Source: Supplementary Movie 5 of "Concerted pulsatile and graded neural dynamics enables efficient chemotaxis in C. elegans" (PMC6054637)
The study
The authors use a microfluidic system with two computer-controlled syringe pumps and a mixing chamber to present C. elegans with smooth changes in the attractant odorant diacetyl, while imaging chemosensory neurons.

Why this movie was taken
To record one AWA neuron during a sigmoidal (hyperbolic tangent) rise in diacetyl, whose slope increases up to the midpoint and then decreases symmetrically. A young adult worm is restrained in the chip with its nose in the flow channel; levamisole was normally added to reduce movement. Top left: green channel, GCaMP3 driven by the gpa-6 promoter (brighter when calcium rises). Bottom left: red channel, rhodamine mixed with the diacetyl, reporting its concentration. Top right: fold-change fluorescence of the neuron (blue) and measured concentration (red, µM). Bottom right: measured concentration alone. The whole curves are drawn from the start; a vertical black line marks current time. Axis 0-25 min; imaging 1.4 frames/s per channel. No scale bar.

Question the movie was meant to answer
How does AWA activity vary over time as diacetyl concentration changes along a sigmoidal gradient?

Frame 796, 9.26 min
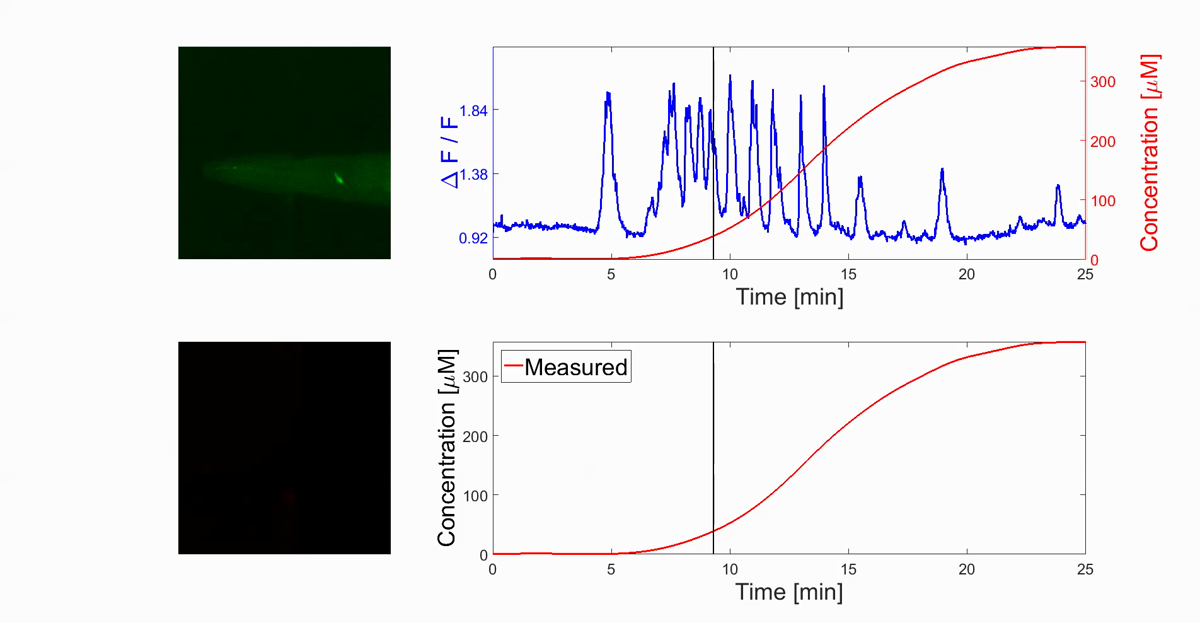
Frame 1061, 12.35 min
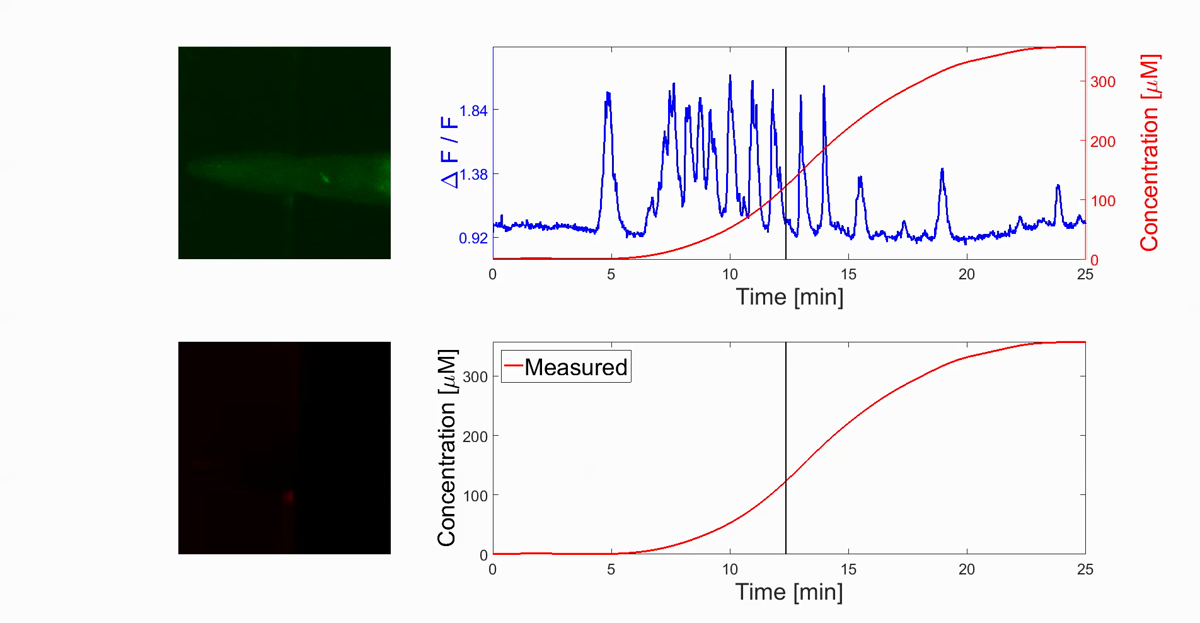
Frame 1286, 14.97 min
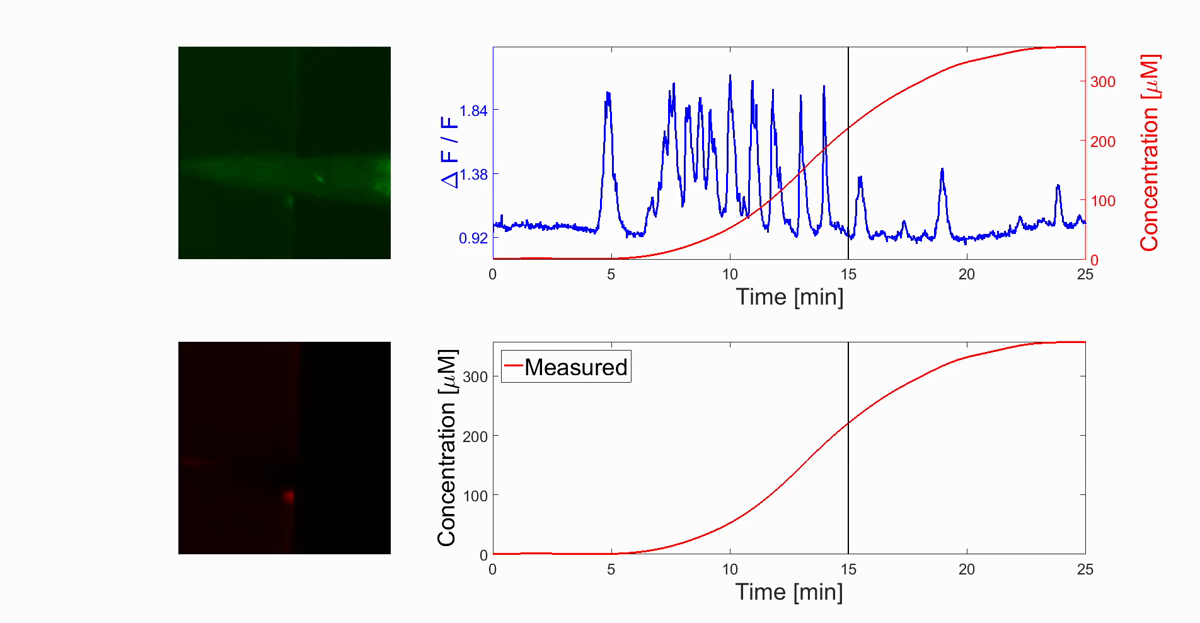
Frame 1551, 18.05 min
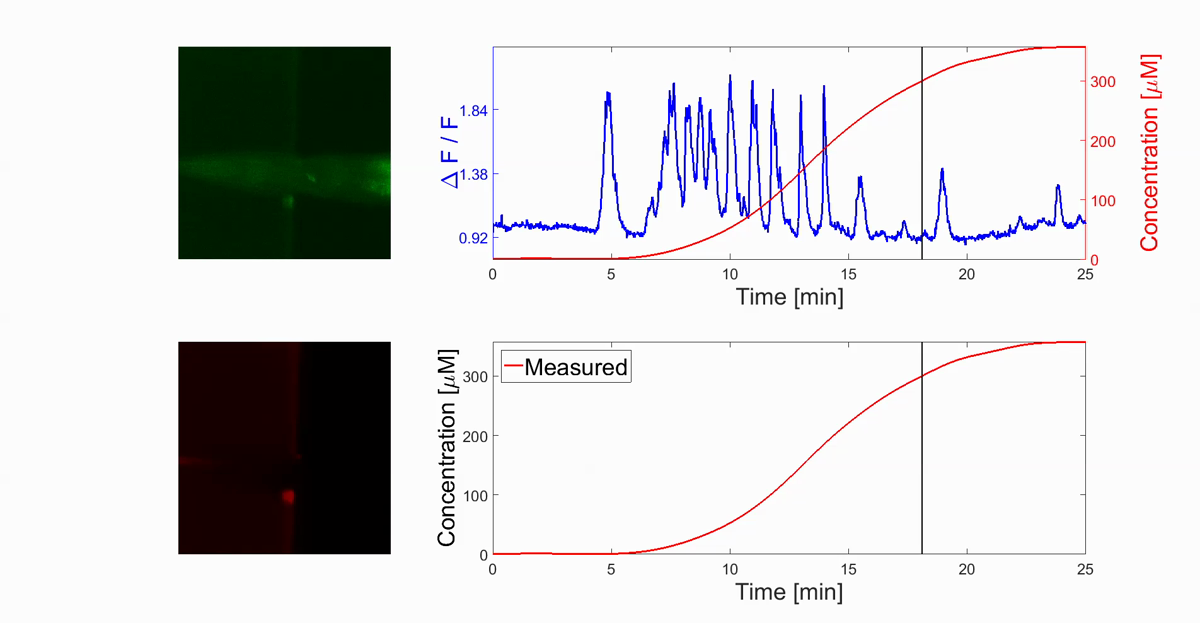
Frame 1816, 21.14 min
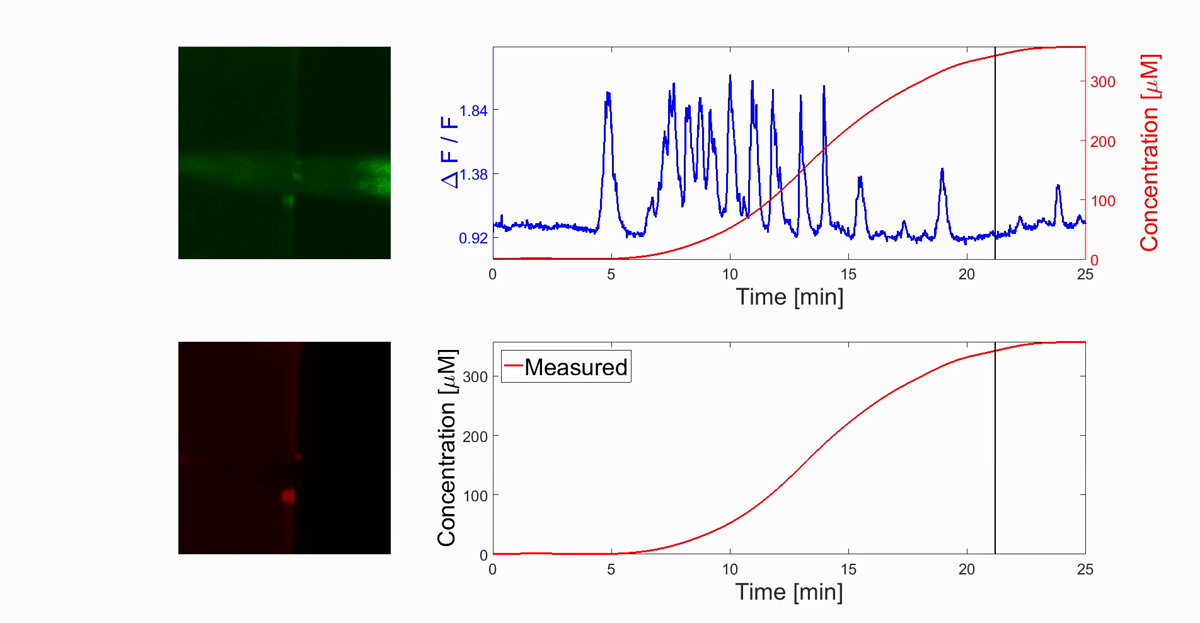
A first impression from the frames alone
AWA firing is strongly asymmetric around the midpoint of a roughly symmetric odour rise. Frames: pulses come about every half minute from 7.5 to 9.3 min on the shallow accelerating rise. They slow to about one a minute before the slope peaks, then become reduced and rare, although similar µM-per-minute slopes recur on the way down. Inference: AWA compares the present slope with its recent history, or with background, and does not report concentration or instantaneous slope. The slowing before the midpoint is notable because the slope is still growing there, so adaptation outruns acceleration of the stimulus. Fatigue with time is confounded in a single worm.

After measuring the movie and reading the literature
Worm smell neuron quiets as odour keeps rising
In this one worm a smell neuron pulses often while an odour starts to rise and seldom later, even when the odour is rising just as fast; this is the source paper's own headline result, and a 2022 follow-up offers an explanation.

The observation is real in the one neuron of the one worm shown. AWA pulses about every half minute at 7.6-9.2 min, when diacetyl rises by 11-17 µM/min, then about once a minute as slope climbs to 40 µM/min at 13.2 min, and gives three small, widely spaced pulses after 14 min. The rising side has higher mean fluorescence in 7 of 7 slope bins, though near the peak the difference almost vanishes. Pulse counts alone do not reach significance. Mean fluorescence falls steadily from 7 to 17 min with no step at the midpoint.

It is not an imaging fault: my tracking of the soma gives back the plotted trace (r = 0.95-0.98) on a stable baseline, though the animal slides forward and the nose leaves view late.

The other movies fit in part. In Movie 6, one worm, 2 of 2 AWA neurons are about three times more active before the slope peak than after, with baseline removed, and drop at about 6.9 min, before the peak at 7.8 min. But the steepest bin goes the other way in both, because of that early drop, and both are as active in the near-flat first minutes. Linear ramps fade late; the exponential recovers late, so elapsed time alone is an unlikely cause, though each is a single animal.

That AWA does not simply report concentration or present slope is supported. Comparison with recent slope or background is not settled: fractional slope falls from 0.72 to 0.03 per minute alongside the pulse rate, and the sine data in the paper do not show the lower later activity that slope adaptation predicts (legend). "Adaptation outruns acceleration" is an untested inference.

None of this is new. The asymmetry is the main result of Fig. 3, which cites this movie; four sigmoids of different timing, level and steepness address fatigue for the population. Supplementary Fig. 15c plots this trace. A decline before the midpoint is visible in the population mean of Supplementary Fig. 8b, while the individual worms of Supplementary Fig. 10 vary greatly. A 2022 paper models the asymmetry by receptor feedback and says that logarithmic receptor activation lengthens successive intervals.

What remains is that frequency falls minutes before height in this worm. With 8 intervals, merged early pulses and peaks near the display ceiling, that is a description, not a finding.

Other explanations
1. Response to fold change alone, about 15%. For: dlnC/dt falls from 0.72 to 0.03 per min together with pulse rate in this worm. Against: population mean activity rises at first while fold change falls (Supplementary Fig. 8). One trace cannot exclude it.
2. Sign of acceleration, about 7%. For: more activity on the accelerating side, raised by the authors; Supplementary Fig. 9 legend. Against: pulses slow from about 9.2 min while slope still grows, there is no step at the peak, and linear ramps pulse for many minutes with little acceleration.
3. Elapsed time or fatigue, about 10%. For: one worm, steady decline; linear Movies 1 and 7 also fade late. Against: late recovery in Movie 4 (1 of 1 movie with a late acceleration); shifted sigmoids in the paper.
4. Imaging artefact, about 3%. Against: raw soma agreement and stable baseline; Supplementary Fig. 15, 17 experiments, no location-activity correlation. Untested: the nose leaves the field late, so odour at the nose tip is not seen there.

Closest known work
PMC6054637 (source; opened): same movie, same asymmetry, same main conclusion, with more worms and controls; it does not describe single-worm slowing minutes before the slope peak. PMC9476886 (2022; opened by passages): AWA pulses to sigmoidal diacetyl are stronger in the first half in experiment and model, with TAX-6/calcineurin feedback and lengthening intervals. PMC4466247 (not opened; search text only): fly projection neurons signal odour acceleration. Left as new: only a descriptive detail of one worm.

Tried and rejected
First digitisation misread the legend line before 6 min; redone. First soma script ran out of memory; redone. Movie 6 was first compared without baseline subtraction, which was unsafe because the baseline drifts down (AWAL 36 to 23, AWAR 32 to 18-20 pixels); redone, same direction in ±2.5 and ±3.5 min. Pulse counts as a test: too few. Movie 4's initial rise: mean height 79.7 vs 60.5 but 2 vs 3 pulses in ±2.5 min, not used as support. Bleaching, focus and drift as causes: not supported. Heights in other movies are pixels, used only within a movie.

